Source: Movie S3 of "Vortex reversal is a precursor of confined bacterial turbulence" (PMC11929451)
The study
The authors confine dense suspensions of swimming Bacillus subtilis (strain 1085) in cylindrical wells of different radii and compare their collective motion with simulations and theory.

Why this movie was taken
It shows the flow in one well of the size series (radius 46.7 µm if S3). The wells are 30 µm deep, in PDMS, which lets oxygen through; about 400 were filmed at once with a 10× objective at 50 frames per second for 150 s. The single panel is a microscope image of the well from above. Green arrows are the bacterial velocity field from particle image velocimetry; the red and blue overlay is vorticity (local rotation), the two colours being opposite senses; which is clockwise is not stated in the text. The printed clock is in seconds, 0.00 to 149.80; playback is real time. Scale bar 20 µm.

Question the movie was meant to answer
How is the collective flow in a well of this size organised, and does it change over time?

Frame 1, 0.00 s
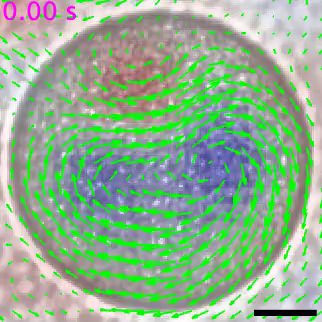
Bacillus subtilis cells, rod-shaped and propelled by bundled rotating flagella, swim here as a dense suspension in a shallow cylindrical well. Oxygen diffusing through the PDMS should sustain their motility. From other work, each swimmer pushes fluid out along its body axis, and in crowds this hydrodynamic forcing, together with steric alignment between neighbours, makes cells move in swirls many body lengths wide. An unconfined suspension becomes turbulent, whereas a small enough circular chamber gathers the population into one stable vortex (PMC6203773). The experiment asks what happens at this intermediate size: the scale bar gives a radius of about 48 µm, which fits the 48.0 or 48.8 µm wells of the series better than the 46.7 µm of Movie S3.

At the start the population is collectively organised but not as a single centred vortex. Most cells join a large clockwise circulation, whose velocity arrows follow the wall around the lower part of the well; its vorticity is stretched into two lobes, suggesting two like-signed cores sharing one outer flow. A smaller, weaker counterclockwise vortex sits against the opposite wall. Between them, cells stream together in a fast jet that bends toward the wall, then turns back into the main circulation. One frame cannot show whether this asymmetric pair is steady or passing.

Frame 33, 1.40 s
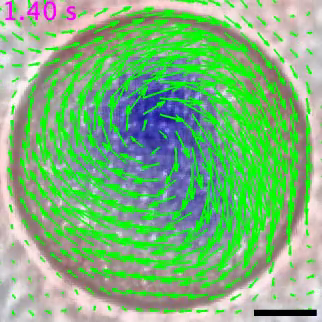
The suspension has reorganised from the asymmetric pair into one well-filling clockwise vortex in under 1.4 s, so the opening pattern was passing. The jet between the vortices strengthened and straightened, and the counterclockwise vortex was flattened against the wall until, by about 0.84 s, cells there had joined the clockwise stream. Meanwhile the two like-signed cores fused into one elongated core, whose long axis then turned clockwise with the flow as it became more compact.

Longer arrows show faster collective swimming, assuming a fixed scale. Individual cells need not swim faster: with the opposing vortex gone, neighbours probably align better and their pushing adds up instead of cancelling, while the wall bends the stream into a loop.

The vortex is still unsettled. Its core lies off-centre, stretched into a comma-like tail, and the strongest stream runs along one side of the well. That lopsidedness could carry the flow onward to another state, so stability remains untested.

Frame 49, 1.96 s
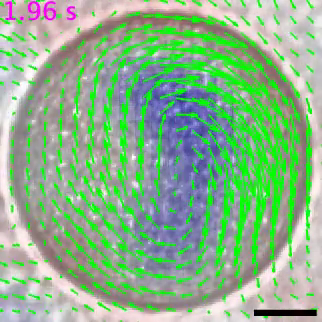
The bacteria still circulate clockwise as one population, but the vortex is losing strength and symmetry instead of settling. Its calm centre has moved roughly 10–15 µm toward the fast stream, and its core has stretched into a weaker band across much of the well, undoing the earlier compaction. On the fast side, cells keep swimming as a narrow, strong stream along the wall. Opposite, they return as a broad, slower stream, and the cells nearest that wall almost stall by 1.96 s.

The fast side probably persists because its cells remain well aligned, while alignment is breaking down across the well. From other work, aligned swimmers that push fluid along their axes tend to buckle sideways, which could deform the core in this way. Flow out of the imaged plane could also shorten the arrows.

The slow layer's shear has the opposite rotational sense, so it could seed a counterclockwise vortex, but no cells have reversed there yet.

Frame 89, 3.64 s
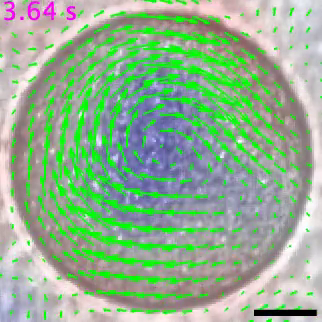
The bacteria lose their single vortex and rebuild it within 1.7 s, circulating clockwise overall throughout. The calm centre first drifts clockwise to about halfway between the well's middle and the wall. By 2.80 s cells on the far side have slowed and a weak second core appears there. Both cores turn clockwise at 3.08 s, then by 3.36 s give way, probably by merging, to one strong core near the middle.

The earlier slow layer did not seed a counterclockwise vortex: cells along that wall have rejoined the clockwise stream. Now cells stall along the formerly fast side, so the weak sector has changed place. Probably alignment fails locally, while the surrounding aligned cells and the curved wall preserve the handedness and draw the swimmers back into one loop.

The stream fades at the wall and re-emerges beyond the stall, so some flow may pass vertically through the 30 µm depth. The single vortex is recurrent here, but not yet steady.

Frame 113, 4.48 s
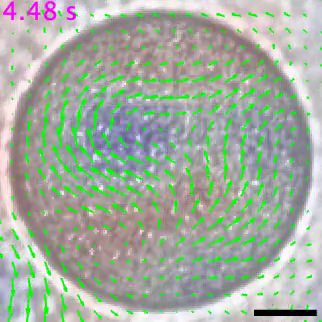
The bacteria lose their well-wide clockwise circulation, and by 4.48 s the flow runs the other way over roughly half the well. First the vortex core stretches from the middle toward the formerly stalled side, while cells above it gather into a fast, nearly straight stream running into the wall (4.20 s). Within the next 0.28 s that stream weakens sharply. Clockwise motion shrinks to a smaller vortex on the opposite side, and cells beside the former stall now stream back across and along the wall in the counterclockwise sense, without yet closing a loop.

Probably the straightened stream outran the wall's ability to bend it and lost alignment, letting differently oriented cells in the stalled sector set local direction. This weakens my suggestion that the wall preserves handedness.

The new stream fans out from a quiet patch and heads into the far wall, so the swimmers may partly be overturning through the depth, which would also shorten arrows in this plane.

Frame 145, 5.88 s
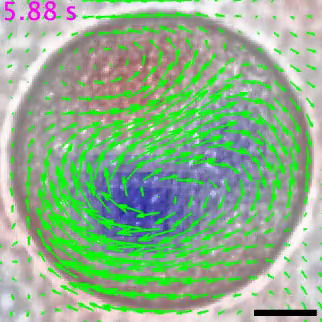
The bacteria abandon the attempted reversal, rebuild a strong clockwise circulation, and then split into an asymmetric pair much like the opening one. At 4.76 s they still stream counterclockwise along part of the wall and cross the well in a broad, straight stream. By 5.04 s a second clockwise core has formed beside that stream and the counterclockwise wall flow has collapsed; by 5.32 s one core dominates and cells along that wall run clockwise again.

The circulation then speeds up markedly, probably as neighbours realign and their pushing adds up. Its core stretches into two lobes, and cells crossing the well form a fast jet. Where the jet meets the wall some turn clockwise with the main loop, while others curl back, completing a weaker counterclockwise vortex by 5.88 s.

So the 4.48 s counterflow was a local, failed reversal. The pair's return suggests a recurring state, perhaps an oscillation, but one recurrence cannot establish a period.

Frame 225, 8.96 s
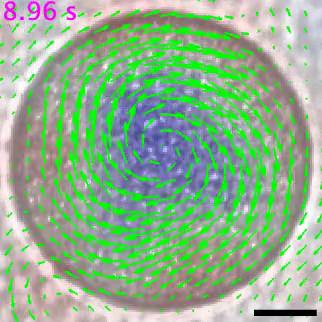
The bacteria strengthen the pair's jet, then lose order, pass through a slow phase and rebuild the most symmetric vortex so far. At first they repeat the opening: by 6.44 s the jet runs nearly straight across the well beside a strong clockwise core. This time no single vortex follows. The counterclockwise vortex fades, and by 7.28 s cells along its wall stream clockwise, but the main loop collapses too: motion nearly stalls over much of the well, leaving a small clockwise vortex near one wall and a weaker core elsewhere. At 7.84 s a slow stream crosses the well, apparently emerging from the wall, so some flow may again pass through the depth.

Cells along the lower wall keep streaming clockwise throughout, probably carrying the handedness through the collapse. By 8.40 s the circulation reconnects around a broad calm centre, and within 0.56 s it is strong, with its core only about 4 µm off-centre. Such rapid recovery suggests swimmers realigning rather than regaining motility.

The opening pair also straightened its jet but reached one vortex without a visible stall, so the same early step can end in either order or collapse, and a regular oscillation looks less likely.

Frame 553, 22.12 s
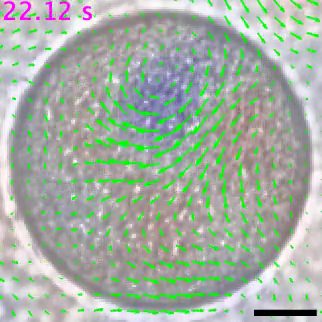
The bacteria now reverse their collective circulation repeatedly. They lose the 8.96 s vortex as its core moves off-centre and the flow slows (11.20 s), rebuild an equally strong, nearly centred clockwise one by 13.44 s, and break that up in turn; from 15.40 s the swimmers around the middle turn counterclockwise. A clockwise vortex takes over only briefly, around 17.6 s. The swimmers then form a strong counterclockwise vortex by 19.04 s, slacken at 19.88 s, and by 21.00 s rebuild counterclockwise flow through most of the well, with two cores joined in one band. Within another second it has nearly stalled, leaving at 22.12 s a weak clockwise vortex against the upper wall.

This corrects my suggestion that wall streams carry the handedness through collapses. The circular wall favours neither sense, so when alignment breaks down, probably by buckling, surviving local streams may seed either rotation. The same sense can also return, as after 19.88 s. Strong flow at 13.44 and 21.00 s argues that the quiet final state reflects poor coordination or out-of-plane flow rather than failing motility.

The senses last unequal times, from about 1 to 4 s, so repeated reversal does not establish a period.

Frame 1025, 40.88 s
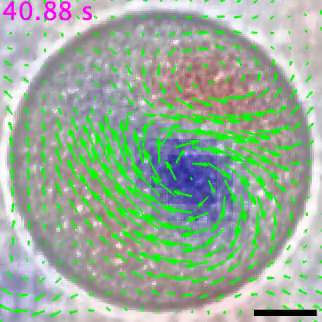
The bacteria keep switching between single vortices of either sense and a counter-rotating pair. The weak clockwise vortex first strengthens briefly (23.5 s), but by 25.20 s counterclockwise flow has replaced it, and by 26.88 s it fills most of the well. Its core lies near one side wall by 28.28 s. A pair follows, its clockwise member dominating at 29.96 s, before coordination drops: by 31.64 s the flow is slow, with clockwise motion against the upper wall and counterclockwise motion below. By 34.72 s the swimmers circulate clockwise through nearly the whole well, then split again. The counterclockwise member is the stronger at 35.84 s, the two are nearly matched at 39.20 s, and at 40.88 s the clockwise one dominates, with a tight core about 11 µm off-centre, sharing a fast jet with a smaller partner, as at the opening.

The well is wide enough for two swirls, and the lead can pass between them while they share a jet, probably because swimmers in that stream can join either loop. Strong flow in both senses supports the wall having no preferred rotation, and recovery after the lull again argues against failing motility. States recur, but their order and duration vary, so no period is established.

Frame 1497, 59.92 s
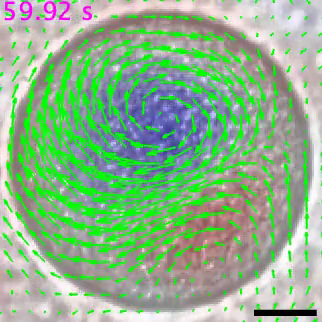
The bacteria hold one clockwise vortex for about 5 s, break it into four smaller vortices, reverse briefly, and end in a counter-rotating pair whose jet runs the opposite way across the well. The clockwise vortex first absorbs its partner: by 44.24 s only a slow sector remains near the upper wall, and strong circulation then fills the well until about 49 s. By 49.56 s it has split into two clockwise and two counterclockwise vortices alternating around the well. Neighbouring swirls therefore turn like meshed gears, each stream feeding the two beside it. By 50.40 s the four have merged into a stream bending between opposite rotations, and at 53.48 s motion is slow, with two weak clockwise patches.

A counterclockwise vortex then takes most of the well (55.44 s), but by 56.56 s it has shrunk to a compact core near the lower wall, and clockwise flow replaces it by 58 s. At 59.92 s a strong clockwise vortex dominates, its core about 13 µm off-centre, beside a weaker counterclockwise one that formed anew after 59 s.

The changed pair orientation suggests that the round wall fixes no jet direction, just as it fixes no rotation. Strong flow after the lull again points to lost and regained alignment rather than fading motility.

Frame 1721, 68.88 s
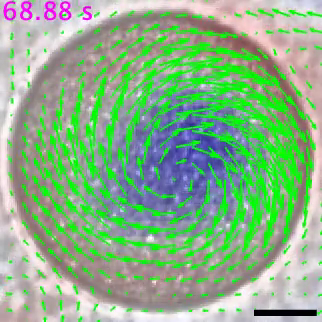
The bacteria pass from one strong clockwise vortex through disorder and a brief reversal to another in about 7.5 s. The clockwise member of the pair first takes over the whole well by 61.32 s, as in the opening seconds. By 62.72 s that loop has fragmented into two clockwise cores with two patches of opposite rotation between and beside them, the alternating arrangement already seen at 49.56 s, but again gone within about half a second. One compact clockwise vortex dominates near a side wall at 64.40 s. By 65.24 s a counterclockwise vortex has replaced it in the middle, and by 67.20 s a broad stream bends clockwise again. At 68.88 s swimmers circulate clockwise through the well, fastest along one wall, with the calm centre about 7 µm off-centre.

The well can therefore hold four swirls at once, but only briefly and while coordination is low. Probably these compete until one recruits most swimmers. A reversal and return within 3 s shows how quickly the winner can change, and the strong recovery again argues against fading motility.

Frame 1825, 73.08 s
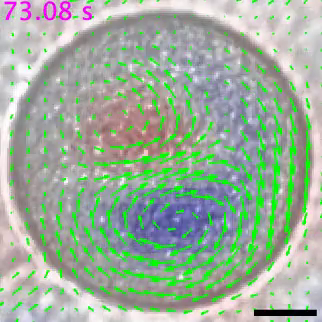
The bacteria sustain one strong clockwise vortex for about 4 s, among the longest spells so far, then lose it within 0.84 s. The vortex first re-centres, and by 70.84 s its swimmers move fast almost all round the well. Its calm centre then drifts until, at 72.24 s, it lies about 10 µm off-centre beside a crowded fast stream along one wall. By 73.08 s the flow is much weaker, and a clockwise vortex near the lower wall shares a stream with a weaker counterclockwise one on the other side of the middle.

Lopsidedness preceded collapse at 1.96 s too, but the uneven vortex at 68.88 s recovered, so it is not sufficient. Probably the bending instability sometimes outgrows realignment. The surviving wall stream may sustain the clockwise member, while shear against nearly stalled cells could help spin up its partner.

So abrupt a slowdown suggests lost alignment or out-of-plane flow rather than oxygen shortage. Unlike the opening pair, this one emerges amid weak flow.

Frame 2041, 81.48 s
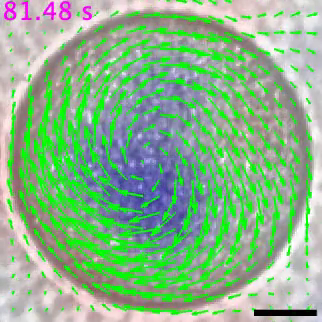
The bacteria reverse, reverse back to a strong vortex, break up again and rebuild. The weaker counterclockwise member of the pair takes over: by 74.48 s it is a compact vortex near the middle, so the larger member does not always win. Within 1.4 s a weak clockwise loop replaces it, and by 76.44 s clockwise swimmers fill the well in a strong, nearly centred vortex that lasts under a second.

Its collapse is uneven. At 77.28 s cells still race clockwise along the lower-left wall while much of the opposite side barely moves; little return flow is visible, so that remnant may close partly through the depth. By 77.56 s most motion has faded. A counterclockwise vortex forms beside the opposite wall by 78.68 s, but at 80.08 s it is gone, leaving two weak clockwise cores with counterclockwise patches between their flanks.

Just 1.4 s later the population circulates clockwise around an elongated core about 5 µm off-centre, fastest at lower left. The two cores probably merged, as earlier, letting swimmers realign. Like-signed cores do not guarantee that outcome: two weak clockwise patches at 53.48 s preceded a counterclockwise vortex.

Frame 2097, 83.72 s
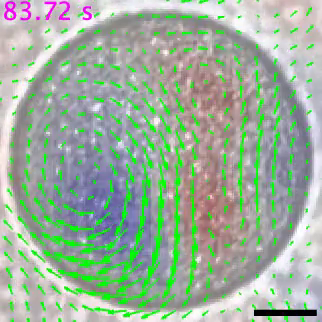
The bacteria split their single clockwise vortex into a counter-rotating pair, and the split begins with a bend in the stream. At 82.04 s, while flow is still fast, the swimmers descending the right side curve inward and then back outward, leaving a patch of opposite vorticity beside the wall. This is the clearest support so far for the suspected buckling, although velocity arrows do not show how cells are oriented.

By 82.60 s the stream has moved toward the middle, and the cells it left behind nearly stall while the clockwise vortex tightens on the left. The jet strengthens again by 83.44 s. Only 0.28 s later those stalled cells swim back up the right side, forming an elongated, weakly closed counterclockwise vortex as the clockwise core, now about 26 µm off-centre, weakens.

Inertia is negligible at this scale, so the return stream probably needs fluid forced back from the wall-bound jet and cells turned by its shear.

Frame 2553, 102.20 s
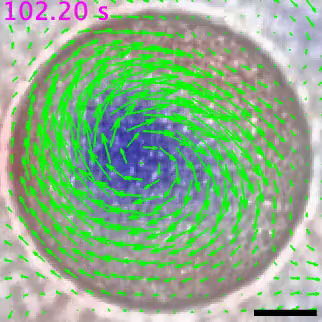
The bacteria hand the well to the counterclockwise vortex, lose coordination several times, and end clockwise. The weakly closed return stream of 83.72 s fills the well by 84.56 s and is strong again at 86.80 s, so a weaker member can again recruit most swimmers. That vortex then disintegrates: motion nearly stalls at 87.92 s, and a clockwise loop crosses the lower half at 88.76 s. By 89.88 s a compact counterclockwise vortex has formed against the upper wall beside a sluggish lower half. Slow phases near 92.4 and 95.2 s, with patches of both rotations sharing bent streams, surround a vigorous pair at 94.08 s, so swimmers can realign and lose order again within about 3 s.

A counterclockwise vortex dominates at 99.12 s, its core roughly 20 µm off-centre. By 99.96 s weaker flow already turns clockwise across the middle, by 100.80 s a clockwise vortex shares a jet with a smaller counterclockwise one, and at 102.20 s clockwise flow fills the well around a core about 6 µm off-centre. The opposite vorticity around its rim reflects cells slowing toward the wall, not a counterflow: they still move clockwise.

The flow at 102.20 s is among the fastest so far, so motility, and probably oxygen supply, remain adequate.

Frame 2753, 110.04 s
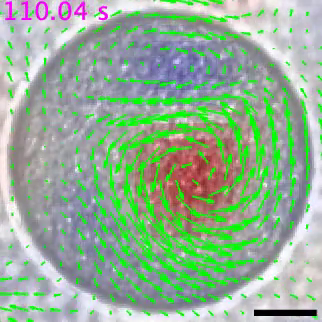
The bacteria reverse from clockwise to counterclockwise by losing coordination and reordering, not by turning an intact vortex around. By 103.32 s the clockwise core has moved about 15 µm off-centre toward the lower wall, still strong, while cells above it stream straight across the well. By 104.72 s that stream separates a weak clockwise vortex from weak counterclockwise flow above, and by 106.12 s motion nearly stalls.

Two counterclockwise cores appear by 107.52 s, leaving one weak core by 108.64 s, so they probably merged, as clockwise cores seemed to. A clockwise patch beside the lower wall then fades, and within 1.4 s one strong counterclockwise vortex forms, about 13 µm off-centre. Above it a weaker clockwise vortex shares its stream, while cells along the left wall barely move.

Passing through a stall probably erases the memory of handedness, letting local streams choose either sense. The fast rebound again fits swimmers realigning rather than recovering motility.

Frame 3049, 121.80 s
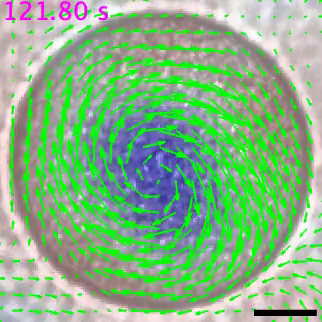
The bacteria swap rotation several times, lose most of their order, then rebuild one strong clockwise vortex. At 110.60 s the counterclockwise vortex weakens as a second clockwise patch grows beside it on the lower left, and by 111.16 s clockwise flow leads there. A pair sharing a stream follows (112.00 s), and after another lull two clockwise cores share one well-wide circulation at 113.96 s. That fails to settle: by 114.80 s a counterclockwise vortex dominates the upper half, and by 115.92 s one clockwise core sits low in the well while an S-bent stream runs into the upper wall. Clockwise flow fills the well at 116.76 s, then fades; weak counterclockwise rotation occupies the middle at 118.72 s, and by 119.84 s most swimmers nearly stall. Within 2 s they circulate strongly clockwise around a core within about 5 µm of the centre.

The first reversal passes through a slowing with several small patches, probably because a new clockwise patch recruits cells the old vortex loses. A weak clockwise vortex by the side wall survives the last lull and probably seeds the recovery: by 120.40 s it has stretched across the middle as one elongated core. A slow phase therefore need not erase handedness as I suggested. Vigorous flow after two minutes still argues against oxygen limitation.

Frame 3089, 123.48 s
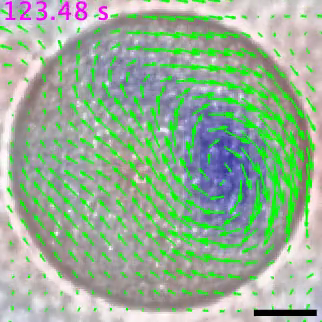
The bacteria keep one strong clockwise vortex for about another second, then lose its well-wide symmetry within roughly 0.6 s. Swimmers still race round most of the well at 122.64 s. By 122.92 s the shear has concentrated where the fast stream bends along the right side, and the calm centre then follows, ending about 18 µm off-centre at 123.48 s. Cells on the left slow sharply, and a weaker tail of clockwise rotation stretches toward the upper left.

Probably the stream has curled more tightly on itself, its sharper bend leaving the left-hand cells outside the main loop. They have not reversed: they drift as a broad, slow sheet toward the left wall, with little visible flow along it to carry the fluid away, so some probably turns through the depth.

Here off-centring and slowing develop together and no opposing vortex has formed, so a partner is not needed to start the breakdown. The right-hand stream's persistence points to local loss of alignment, not a general loss of motility.

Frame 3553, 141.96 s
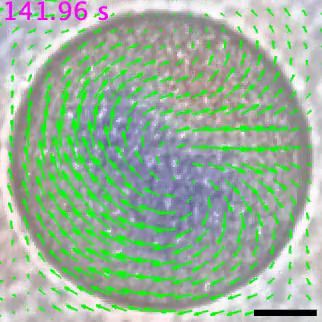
The bacteria break up, rebuild and reverse their circulation twice more, ending clockwise but not fully organised. A clockwise vortex returns weakly at 124.88 s, yet by 126.56 s coordination is low, with the main clockwise patch on the left. By 127.68 s a strong clockwise vortex is back, its core to the right of the middle. The surviving patch therefore did not mark where recovery would appear, which weakens my idea that survivors seed it.

Clockwise rotation lasts until 132.72 s, by then beside a weak counterclockwise partner at lower left. Counterclockwise flow leads from about 135 s, and at 135.80 s its vortex shares a fast jet with a clockwise one below. The reversal then undoes itself: by 136.92 s a larger clockwise vortex holds most of the well beside a small counterclockwise one, and only after that pair dissolves does counterclockwise flow dominate, at 138.88 s. The lead thus passes back and forth, probably as streams between the swirls recruit cells to either loop.

At 141.96 s swimmers circulate clockwise around a core stretched across the middle. A stream splits at the right wall: its lower branch feeds the loop, while the upper fans out and fades without visible return, perhaps through the depth or as the start of another pair. Brisk flow this late still argues against oxygen limitation.

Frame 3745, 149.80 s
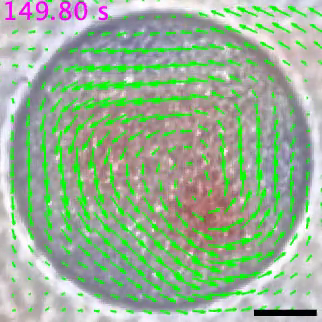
The bacteria finish reversed. Their clockwise circulation strengthens, splits, and gives way to counterclockwise flow that fills most of the well. The stretched core of 141.96 s compacts into a strong clockwise vortex by 143.36 s, so the fading upper stream did not prevent recovery. By 144.76 s a counterclockwise partner shares its stream at upper right. That partner is gone by 145.88 s, but a weaker counterclockwise patch at lower right now flanks a stream heading toward the left wall.

Net rotation changes sign between 146.2 and 146.7 s while flow stays brisk, and by 147.28 s counterclockwise rotation dominates below a similarly directed stream. Probably aligned swimmers in that stream were recruited to the opposite loop without turning around, so reversal need not pass through a stall. By 149.80 s the left wall turns the stream downward, closing the loop. Rotation is strongest at the sharp lower-right bend, about 20 µm off-centre, so this vortex looks unsettled too.

Across 150 s, this well supports recurring vortices of either sense, never a lasting one. Its net rotation has changed sense about 33 times, at intervals from under 1 s to about 15 s, with no detectable period. Vigorous final flow argues against oxygen loss driving the switching.

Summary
*Bacillus subtilis* cells swim by rotating flagella. In a dense suspension their alignment with neighbours and the fluid they push probably reinforce each other, while the round wall bends their streams into loops. In this well that order repeatedly forms and fails. The cells began as an asymmetric counter-rotating pair (0.00 s), merged into one clockwise vortex by 1.40 s, and returned to a pair by 5.88 s. A nearly centred clockwise vortex formed by 8.96 s, and reversed circulation was present by 15.40 s. Single vortices of either sense, pairs, slow phases and brief four-vortex patterns followed. Clockwise circulation filled the well for about 5 s from 43.7 s, then broke into four alternating vortices at 49.56 s; another clockwise spell lasted about 4 s from 68.6 s. Counterclockwise flow was strongest at 26.88 s and returned at 86.80, 110.04 and 149.80 s, with clockwise spells between. About half the switches dipped into the slowest flow; others, as at 146–147 s, kept moving briskly while the lead passed across a shared stream. Strong flow after lulls suggests cells realigned rather than regained lost motility.

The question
Flow here is organised mainly as one vortex, often off-centre, or as an unequal counter-rotating pair sharing a jet. Four alternating vortices appear only for moments (49.56, 62.72 s). No state lasts. Net rotation changed sense about 33 times in 150 s, most switches taking about a second, at intervals from 0.6 to 15 s. I found no period; an added 10 s cycle as strong as the natural fluctuations would have been detected. The radius measures about 48 µm, not 46.7 µm. In two companion wells matched by size, cells kept one rotation for all 150 s at about 44.6 µm and reversed about five times at about 46.7 µm. Order therefore becomes shorter-lived with size, although one well per size cannot fix the thresholds.

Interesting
1. Cells here circulated clockwise for 63% of the time, and strong clockwise flow was much commoner than strong counterclockwise flow. Flagellar rotation makes swimmers near a surface curve one way, which could bias handedness, but the companion wells showed no shared bias and the smallest turned counterclockwise throughout. A flaw in this one well is as likely. Confidence in chirality is low. Test: measure handedness in many wells, then swap or match top and bottom surfaces.

2. Streams sometimes ended at a wall without visible return (4.48, 77.28, 141.96 s). Some flow may overturn through the 30 µm depth. Confidence is moderate to low, because poor alignment also shortens arrows. Test: image several depths quickly, or compare shallower wells.

3. Bending of a fast stream preceded a split (82.04–83.72 s), and off-centring accompanied breakdown (122.92–123.48 s), yet the uneven vortex at 68.88 s recovered. Alignment may fail only when bending outruns realignment. Confidence is moderate for the sequence, low for the cause. Test: track orientations of sparse fluorescent cells, and ask whether bending predicts collapse in strains of different cell length.

